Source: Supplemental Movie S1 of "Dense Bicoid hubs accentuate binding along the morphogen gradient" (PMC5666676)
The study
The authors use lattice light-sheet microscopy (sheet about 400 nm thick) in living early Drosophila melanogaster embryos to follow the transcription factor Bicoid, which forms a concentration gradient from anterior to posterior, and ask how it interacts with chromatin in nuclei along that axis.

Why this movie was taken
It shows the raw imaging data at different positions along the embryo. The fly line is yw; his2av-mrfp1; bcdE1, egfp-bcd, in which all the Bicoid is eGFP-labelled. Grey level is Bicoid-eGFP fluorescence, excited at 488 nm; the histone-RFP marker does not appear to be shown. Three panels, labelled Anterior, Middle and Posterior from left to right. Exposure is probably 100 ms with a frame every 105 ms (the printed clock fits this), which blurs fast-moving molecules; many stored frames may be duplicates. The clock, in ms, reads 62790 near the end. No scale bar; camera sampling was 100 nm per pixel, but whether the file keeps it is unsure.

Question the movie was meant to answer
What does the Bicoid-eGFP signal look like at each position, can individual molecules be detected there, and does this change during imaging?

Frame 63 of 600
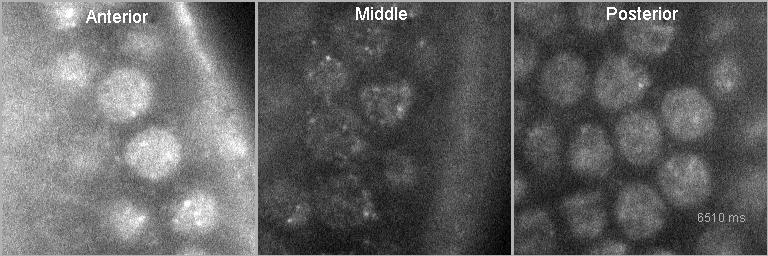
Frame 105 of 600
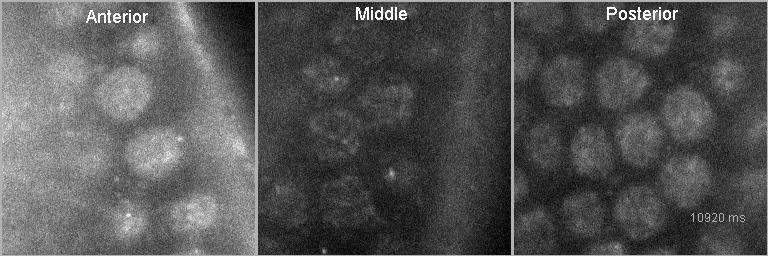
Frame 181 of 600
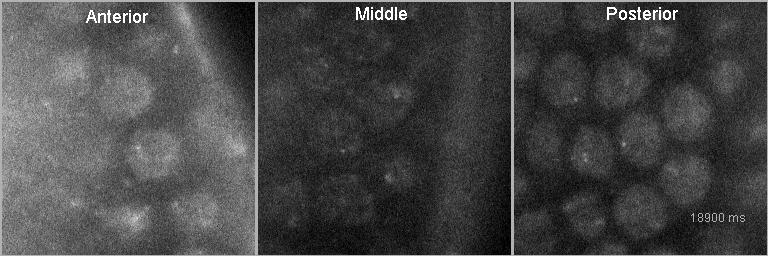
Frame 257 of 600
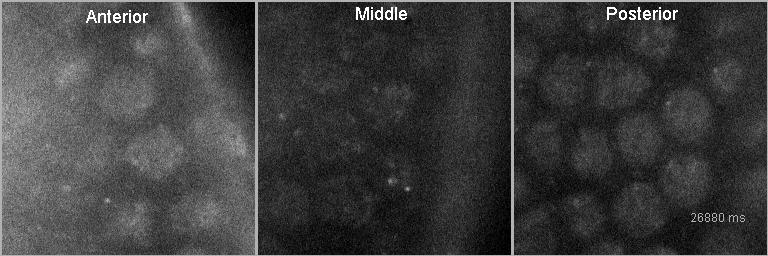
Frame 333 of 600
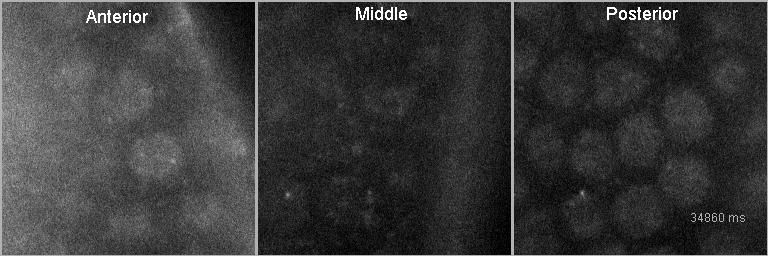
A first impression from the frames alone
A large anterior nucleus may carry its own long-lived enriched flank, hidden at first by saturation. Seen in frames: in the close-ups a patch or point sits on the same flank, allowing for slight drift, at frames 63, 69, 103, 137, 154, 171 and 206, and again near there at 333, 342, 445, 513 and 561. It varies from a broad haze to a sharp point, and is weak or absent in other frames such as 240, 257 and 359. The notes linked it only over several seconds. Inference: recurrence over about 50 s suggests a fixed Bicoid-enriched domain where bulk concentration is highest, so such places would not be special to the middle or posterior. The link rests on sampled frames and could be selective.

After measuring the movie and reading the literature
Lasting Bicoid patch in an anterior nucleus
One of three sharply focused nuclei in the anterior panel keeps a roughly one-micrometre Bicoid-rich patch in the same place for about a minute, an ordinary example of the Bicoid hubs that the paper already reports in anterior nuclei.

What cannot be tested comes first: this movie has one channel, one plane and no Zelda-null or free-GFP counterpart, so the cause of the patch and the exchange of molecules within it are not shown here. Its existence and persistence are.

The first reader suspected that the lower large anterior nucleus carries a fixed Bicoid-rich flank, hidden at first by saturation. I registered the nucleus with the patch masked, picked the brightest interior point from frames 41-100, and tested it in frames 101-600. It averaged 1.118 times the nuclear mean; the best of 124 control discs at equal depth reached 1.059. A second version with different masks agreed, with 10 of 10 bins above the 95th control percentile. The maximum stayed within about 4 pixels for 59 s. Background fitting and surface-side controls did not abolish it. Clipping hid it: the patch was fully saturated to frame 21 and clean by frame 63.

Several measurements limit the claim. Only 1 of 3 focused anterior nuclei passes, against 2 of 5 middle and 5 of 7 posterior nuclei. In the second large nucleus the early-chosen point fails, and a flank that rose from about frame 185 was noticed only afterwards. The excess in the main nucleus fell by more than half in frames 185-330 before partly recovering, though no 5 s bin lost it. Its frame-to-frame fluctuations resemble controls, so rapid exchange is inferred from the paper's tracking and FRAP, and a slow aggregate is not excluded. About five times more bright spots occur there than in controls, which favours a hub. A common bias to the embryo surface is not supported.

The reader's inference, that such places are not special to the middle or posterior, holds for this one anterior nucleus and is the paper's own statement: hubs occur across the axis with similar characteristics. Figures 2B and S7 plot anterior examples; the methods count 436 clusters in 12 anterior nuclei; Figure 3C shows them lost without Zelda. Movie S4 follows anterior clusters for 85 s, and Movie S2 keeps similar regions over 90 s. Later work measured lasting confinement areas over 30 s.

What goes slightly beyond the text is the one-minute positional stability of one anterior hub that the paper would call transient. The finding is real, but ordinary and already in the source.

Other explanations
1. Selective frames or noise: rejected by held-out location, rank 1/125 and 1/169 (<0.01).
2. Illumination gradient or cortical haze: not removed by background fit or surface-side controls (<0.03).
3. Clipping creating the patch: rejected; clipping hid it (<0.01).
4. Slowly exchanging aggregate of eGFP-Bicoid: about 0.05. For it: fixed position. Against: excess fell 26 to 8-10 grey levels as the nuclear excess over its ring fell 56 to 12, though an aggregate would bleach too, so this does not exclude it.
5. Chromatin domain, envelope fold or nucleolar edge that shapes the haze without hub-like binding: about 0.10. For it: elongated shape and fixed place. Against: local excess of bright spots. A shared surface-facing bias fails in the middle panel (dipoles +0.56, +0.34, -0.30, +0.04, -0.12).
6. His2Av-RFP bleed-through: <0.03; 560 nm dichroic and 525/50 filter on the eGFP path.

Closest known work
PMC5666676 (opened; source, nearest): same protein and line, hubs at all positions including anterior. Left over: this nucleus and its one-minute positional stability are not singled out.
PMC11691696 (opened, passages): Bcd-GFP maxima stay in confinement areas of about 370 nm radius during 30 s videos, about eightfold denser inside, tau_on 2.4 s and tau_off 1.6 s. Same kind, lasting place with flickering occupancy; here the patch is larger and followed about twice as long, in one nucleus.
PMC6307861 (opened, passages): interphase Bcd hubs are dynamic, with variable persistence, and it calls them short-lived.
PMC11042322: listing only, not opened.

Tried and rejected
Shared surface-facing bias: middle panel mixed and several masks incomplete, so not claimed. Two blurred anterior nuclei pass the held-out test only by central dome shape and are not counted. First S2 correlation was dominated by the panel border and redone. Gain-2 views were clipped. Literature search for an apical heterochromatin explanation gave no direct match.

